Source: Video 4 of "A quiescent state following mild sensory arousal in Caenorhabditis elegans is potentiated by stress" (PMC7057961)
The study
The authors film single adult C. elegans in small wells, give brief aversive stimuli such as substrate vibration, and measure movement and stillness before and after. They test how cellular stress, or overexpression of the growth factor EGF, alters this behaviour, and which genes and neurons matter.

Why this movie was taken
To inspect by eye how wild-type (WT) worms and unc-31 mutants react to vibration. UNC-31 (CAPS) is needed for dense core vesicle release, and so for normal neuropeptide secretion. Eight wells, one worm each: outer two columns WT, middle two unc-31. Both groups probably carry the heat-shock EGF transgene, but the caption does not say so. Dark-field imaging, no fluorescent marker; worms look bright. Coloured dots are the authors' scoring, on screen from the start: green, locomotor response; yellow, twitch; red, no response. Printed clock runs from -10 to 15 s, about 1 frame per s, vibration at 0 s (usually 1 kHz, 1 s). The device itself shifts slightly during vibration. Scale bar 3 mm.

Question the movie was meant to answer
How does each worm's movement or posture change, if at all, around the vibration, and do the genotypes differ?

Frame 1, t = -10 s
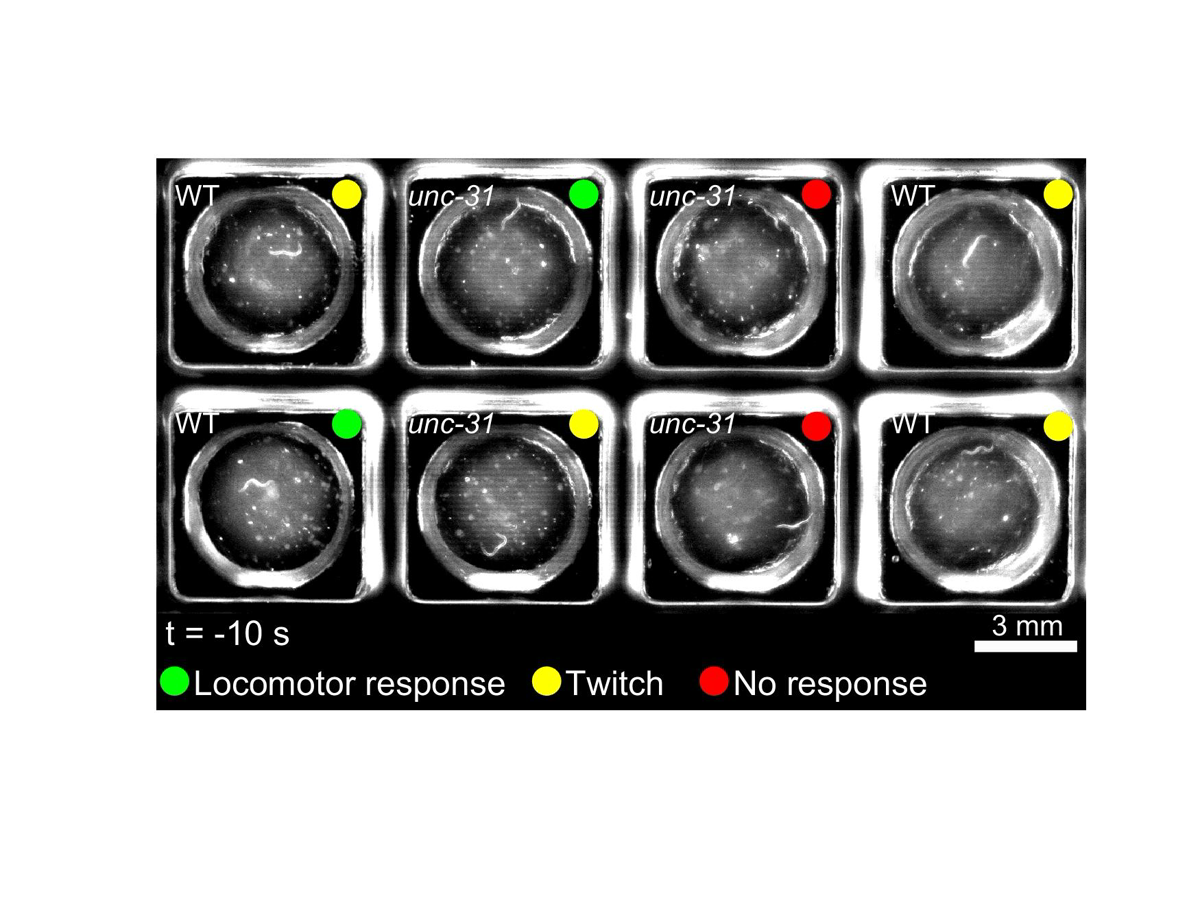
Each well holds one adult C. elegans, whose nervous system must turn a brief shake into movement. In other work, gentle-touch neurons detect substrate vibration through MEC-4 channels and signal to interneurons that select backward or forward crawling; motor neurons then drive dorsal and ventral body-wall muscles in alternation, sending bends along the body. Neuropeptides tune how readily this circuit runs. EGF, for instance, activates the ALA neuron, whose peptides suppress locomotion in a sleep-like state (PMC5241116). Because unc-31 mutants release dense core vesicles poorly, comparing them with WT asks whether peptide signalling shapes the response to vibration. If the EGF transgene is present and was induced, some WT worms may already be quiescent, while unc-31 worms crawl slowly for other reasons (PMC12088594).

Ten seconds before the stimulus, the worms hold varied postures: both left WT worms are bent, the lower right WT is wavy, the upper right WT is straighter, and the lower left unc-31 is strongly curved. The other three unc-31 worms lie at their well edges, each with part of the body against or on the rim, where small movements are easily overlooked. Bends are compatible with crawling or with resting, so one frame cannot say who is active; the dots give the authors' later scoring, not the present state.

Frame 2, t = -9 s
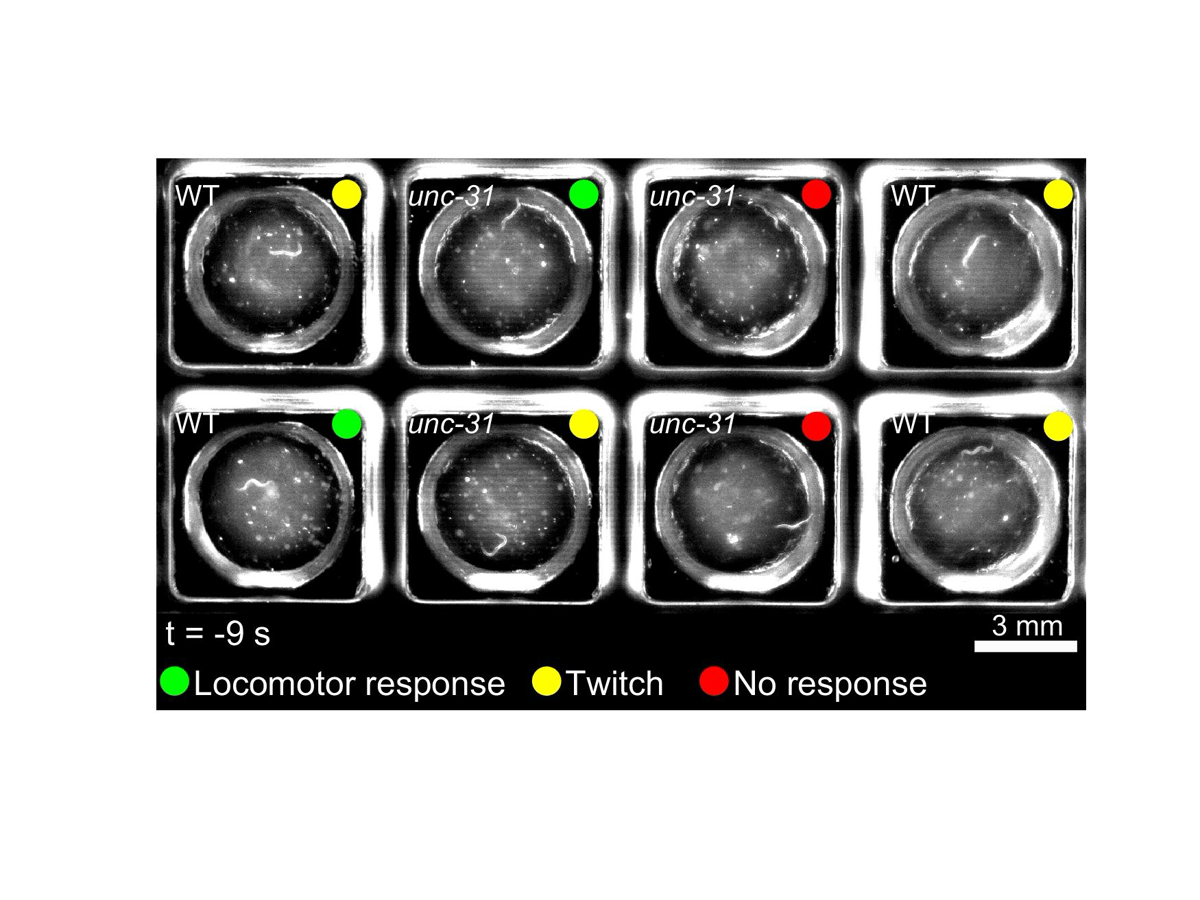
Over this second before the vibration, most of the clearly visible worms hold their posture. An adult crawling freely on agar typically covers roughly 0.1 to 0.2 mm per second, enough to show here, yet neither the upper left WT worm nor the two unc-31 worms in the left half of the array have visibly advanced or changed their bends. Their body-wall muscles are therefore not driving a travelling wave at this moment.

The lower left WT worm is the possible exception: its bends look slightly reshaped and one end sits a little further out, with no clear displacement of the body. That would fit a small local muscle contraction, but the change is close to the limit of detection and needs later frames to confirm.

Stillness in both genotypes is compatible with EGF-induced quiescence in WT and sluggishness in unc-31, though one second could also catch an ordinary pause. It does provide a quiet baseline.

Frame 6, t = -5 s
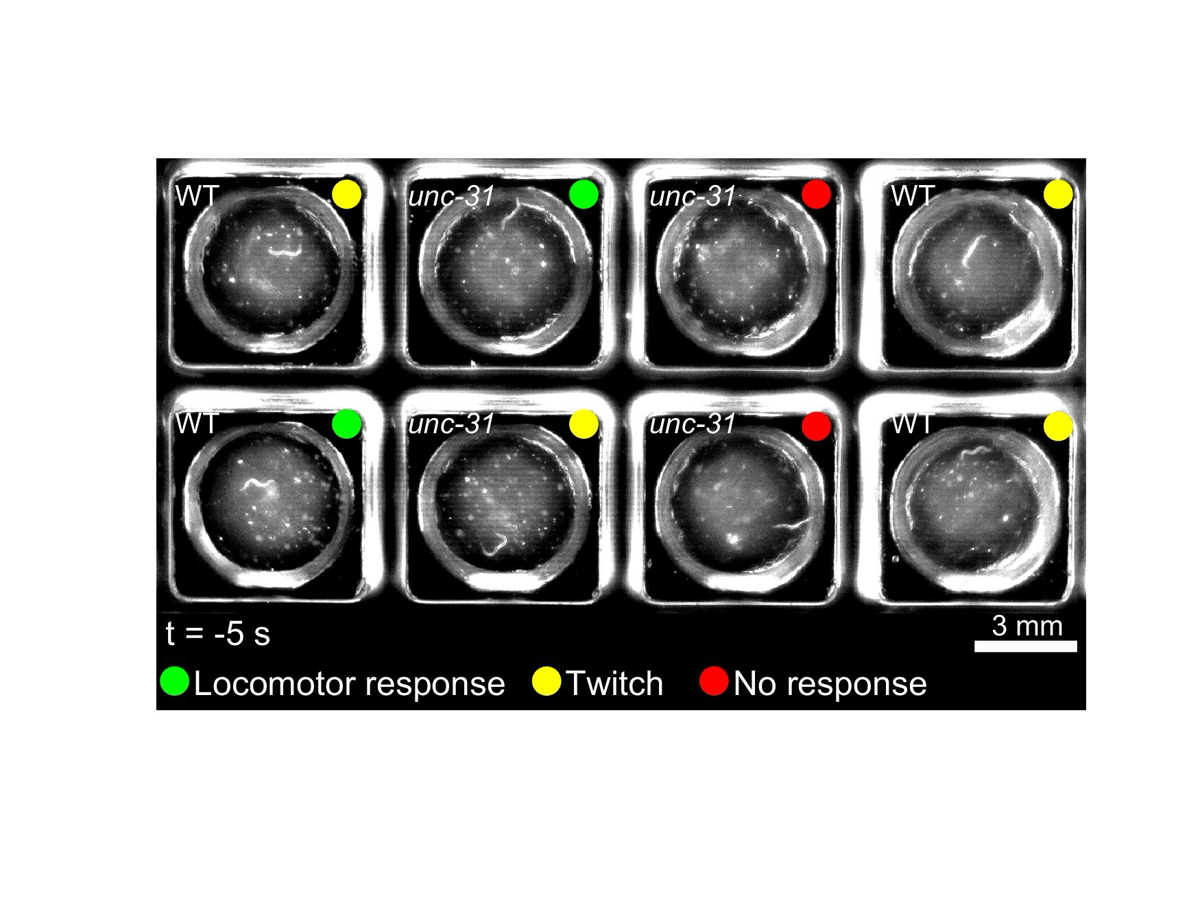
The lower left WT worm is creeping rather than resting. Its whole body first edges outward, then turns back at about -7 s, and in the last two seconds its outer end draws in by roughly 0.15 mm while the inner end advances a similar amount and the crests of its bends stay nearly in place. Both ends shifting along a fixed track is what slow crawling on agar looks like, so motor neurons are probably passing a weak, slow bending wave, well below normal crawling speed, and the switch of direction suggests that forward and backward commands are both within reach.

It is not alone. The lower right WT draws in its outer end by about 0.15 mm while a bend deepens at the other end. The upper left WT slowly lifts one end by about 0.1 mm. Among the unc-31 worms, the lower right one swings its rim end by about 0.1 mm, and the upper right one starts to straighten its free end. Only the upper right WT and the two left unc-31 worms are essentially still. Quiescence is therefore incomplete in both genotypes, and later responses must be judged against this slow spontaneous movement.

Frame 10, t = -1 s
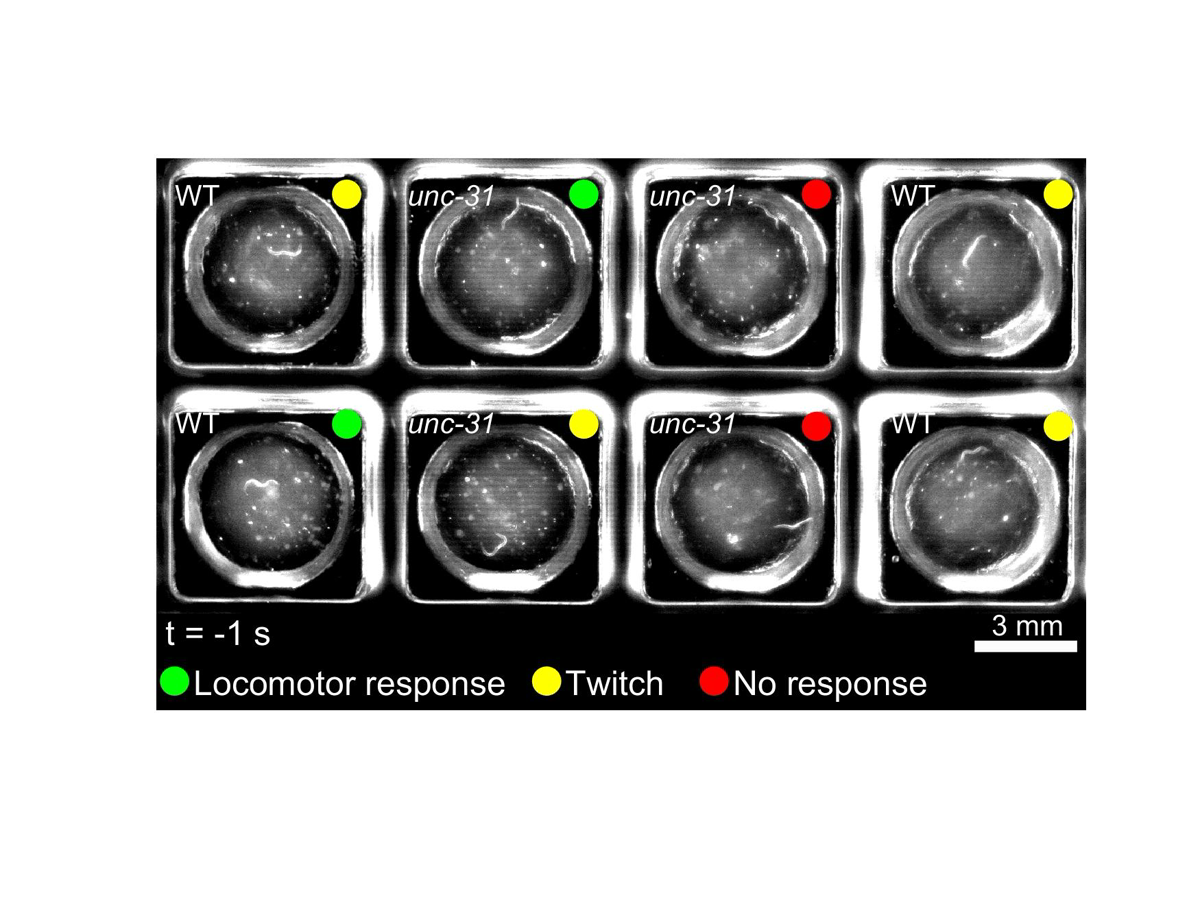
The lower left and lower right WT worms enter the last second before the vibration still slowly active. In the lower left worm the outer end draws in and the inner end advances, each by roughly 0.1 to 0.15 mm over four seconds, while the crests stay put; this parallel shift fits very slow crawling, about 0.03 mm per second, better than bends deepening on the spot. The lower right worm does the same along its own track: its outer end draws in by about 0.1 mm and its leading end pushes forward by about 0.2 mm. Motor neurons are therefore driving opposing dorsal and ventral contractions weakly in both, and their locomotor circuits are not fully shut down.

Two unc-31 worms also move slightly without travelling: the upper right one straightens its free end, and the lower right one keeps turning its rim end. The upper right WT and the lower left unc-31 hold still, as very nearly do the upper left worms of both genotypes. That stillness fits quiescence or sluggishness, but only the reaction to vibration can show whether sensory input still reaches the motor circuit.

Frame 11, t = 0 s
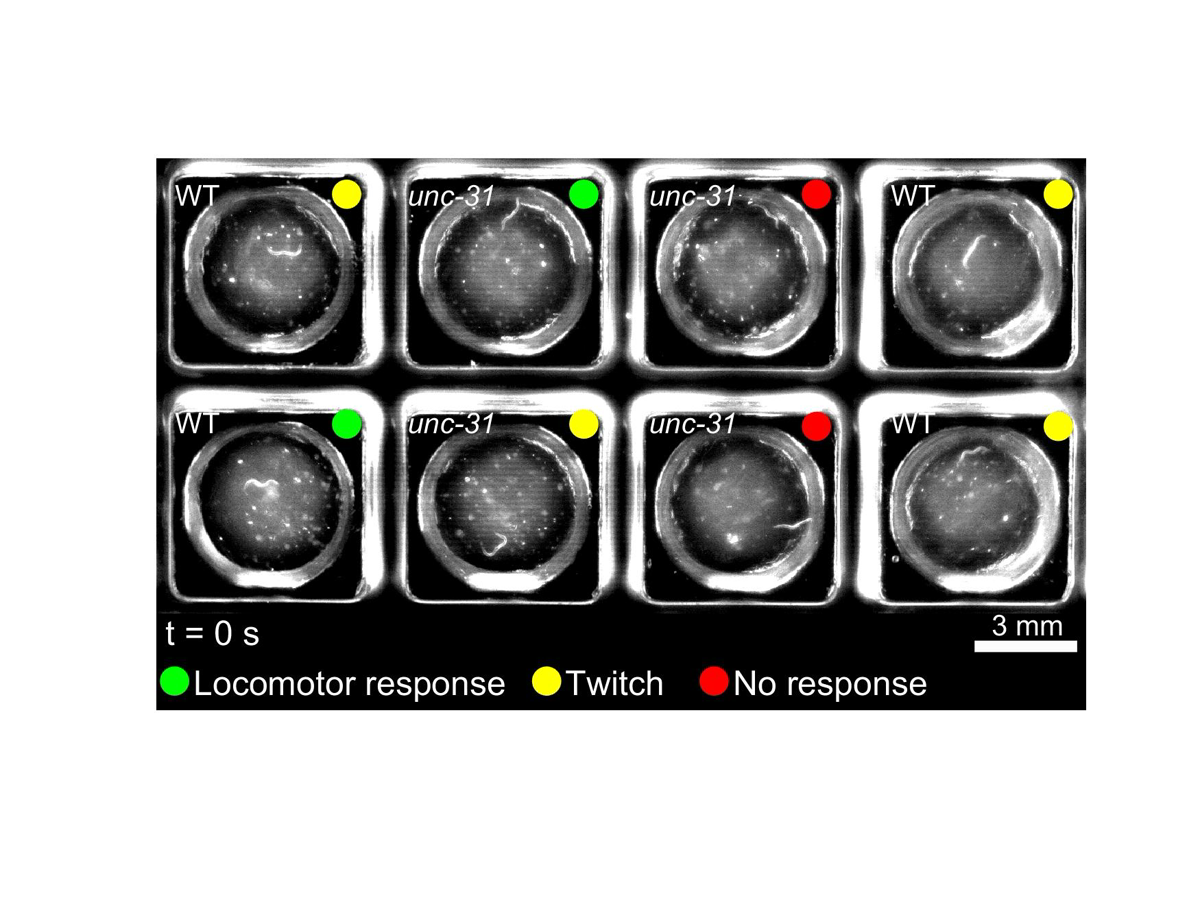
None of the worms, WT or unc-31, has visibly responded as the clock reaches the vibration. Their bends and positions match those of a second ago, and even the lower left and lower right WT worms, which had been creeping, show no further shift. Their slow crawling has either paused or moved too little in one second to detect.

This stillness does not yet show a failure to respond. Nothing in the frame, including the wells, tells whether shaking has already begun. In other work, touch neurons and command interneurons begin a reversal within about a second of a mechanical stimulus, so one image at onset could precede any muscle contraction. It therefore serves best as the final baseline posture, and says nothing yet about a difference between genotypes.

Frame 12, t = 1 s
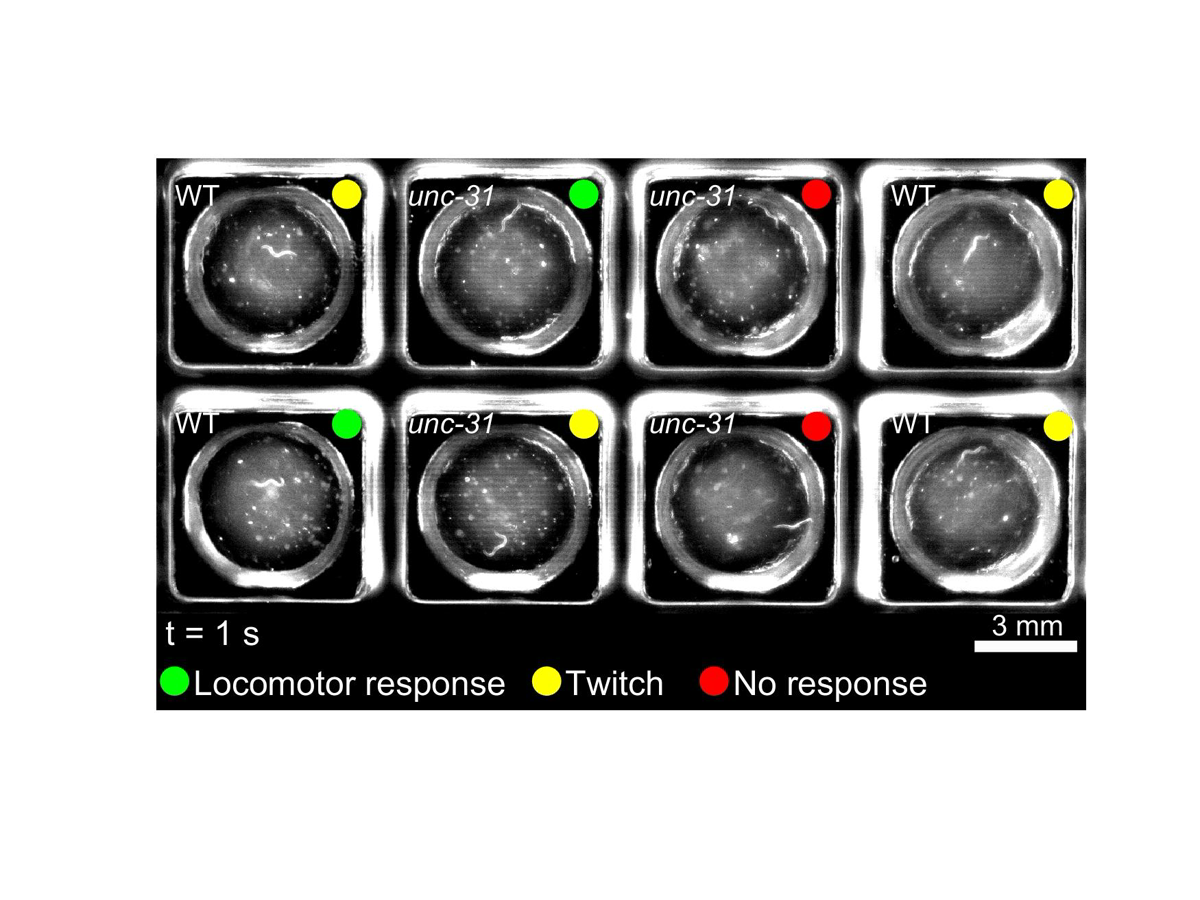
Vibration now reaches the motor circuit in both genotypes: three WT and two unc-31 worms change abruptly within this second. The upper left WT slides along its own track by roughly 0.2 mm, its trailing hook unfolding as the other end pushes out. The upper right WT, motionless until now, pulls in its trailing hook by about 0.2 mm and forms a new bend at the leading end. The lower left WT moves furthest, about 0.2 to 0.3 mm, at or above normal crawling speed and in the direction it was already creeping, so vibration probably sped up a weakly active circuit. The lower right WT, also creeping beforehand, draws in its outer end by only about 0.1 mm. Head and tail are not resolved, so forward and backward cannot be told apart.

The upper left unc-31 withdraws its rim end by about 0.15 mm and pushes its free end into the well, so its motor circuit responds without delay. The lower left unc-31 pulls its ends into a new shape by about 0.1 to 0.2 mm, fitting its twitch score. The two unc-31 worms scored as unresponsive show no abrupt change. Impaired dense core vesicle release has therefore not blocked fast transmission from touch to muscle.

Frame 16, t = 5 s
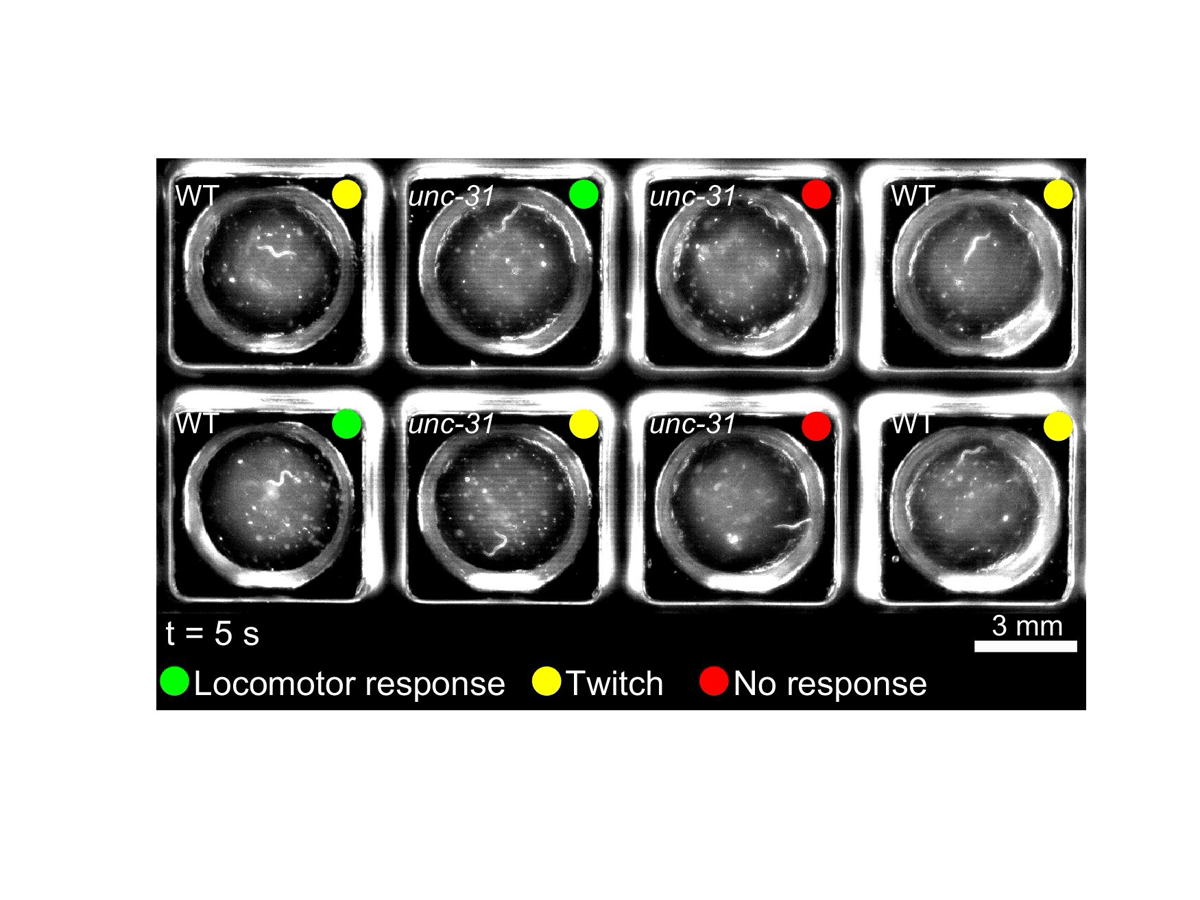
Vibration is followed by continued locomotion in two worms, one of each genotype. The lower left WT turns its leading end sharply, bends it back the other way and pulls the trailing end along behind; its body advances about 0.4 mm by 4 s and then stops. Motor neurons must be passing alternating dorsal and ventral contractions along the body for several seconds. It keeps the direction of its creeping just before the stimulus, so vibration probably strengthened an ongoing command rather than triggering a reversal.

The upper left unc-31 moves on more slowly: its free end gains roughly another 0.13 mm and curves to one side as the body slips off the rim. This matches its locomotor score, and the low speed fits the slow crawling of unc-31 mutants in other work (PMC12088594).

The upper left WT reaches out by another 0.15 mm or so by 2 s, then holds, while the upper right WT only nudges its leading end. Their muscles were thus activated mainly during the stimulus. The lower right WT and the lower left unc-31 stay still, and the lower right unc-31 just curls its rim end a little further. EGF-driven peptide signalling could explain the early return to stillness in WT, but the movie does not test it.

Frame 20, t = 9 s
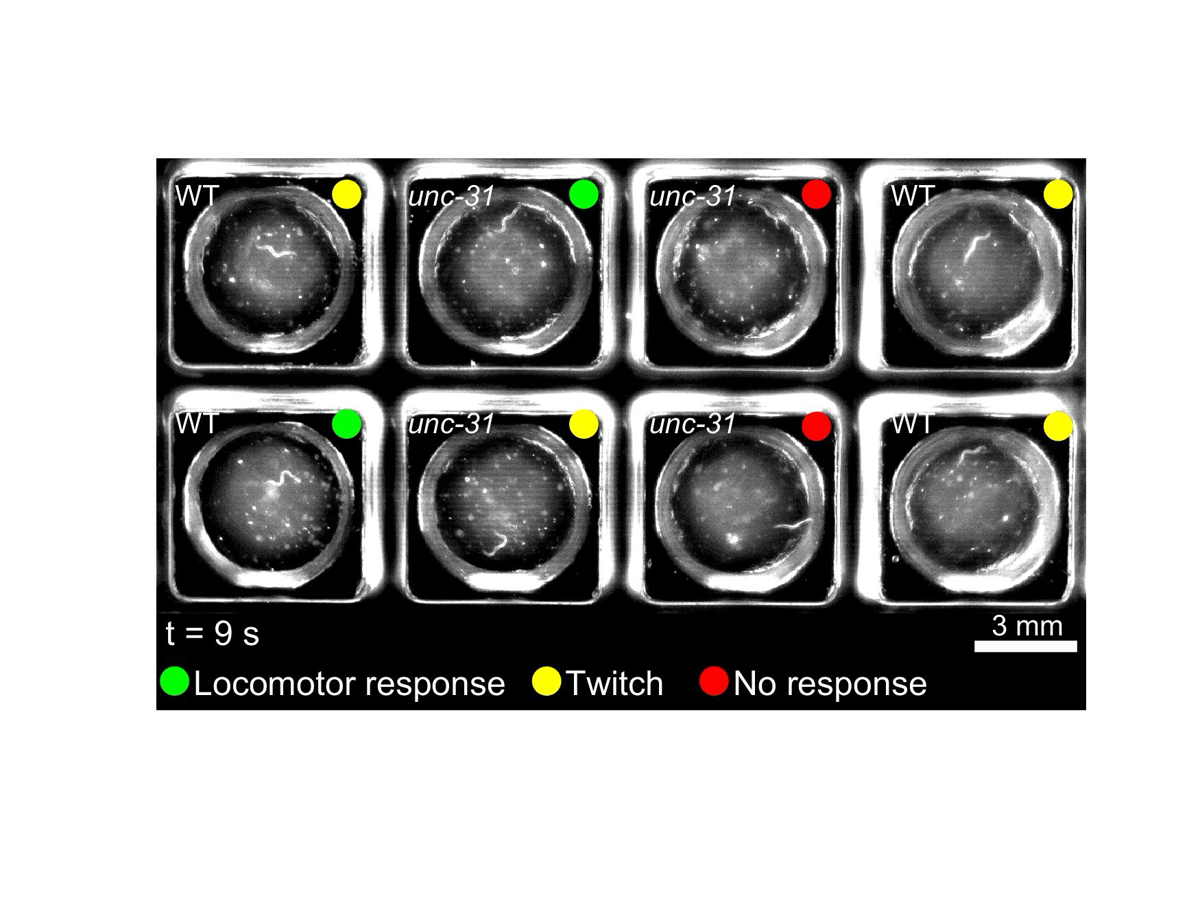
The lower left WT worm has stopped crawling, so the drive that vibration gave its locomotor circuit lasted only about 4 s. Its bends now stay in place along the body and neither end advances. Even the slow creeping seen before the stimulus is no longer detectable, so the worm has not simply returned to its earlier low activity. The lower right WT, which also crept beforehand, is likewise motionless. Touch-evoked excitation has probably faded, and motor neurons no longer pass a bending wave along the body. Peptide-driven quiescence could be reasserting itself, but an ordinary pause after escape would look the same over four seconds.

The upper WT worms hold the postures they adopted after their brief responses, with no delayed crawling. Among the unc-31 worms, the upper left one is still slightly active: its free end edges on by about 0.05 mm, a residue of its locomotor response. It is the only worm clearly moving now, which hints that the full stop seen in WT may be weaker without normal peptide release. The other unc-31 worms show hardly any change.

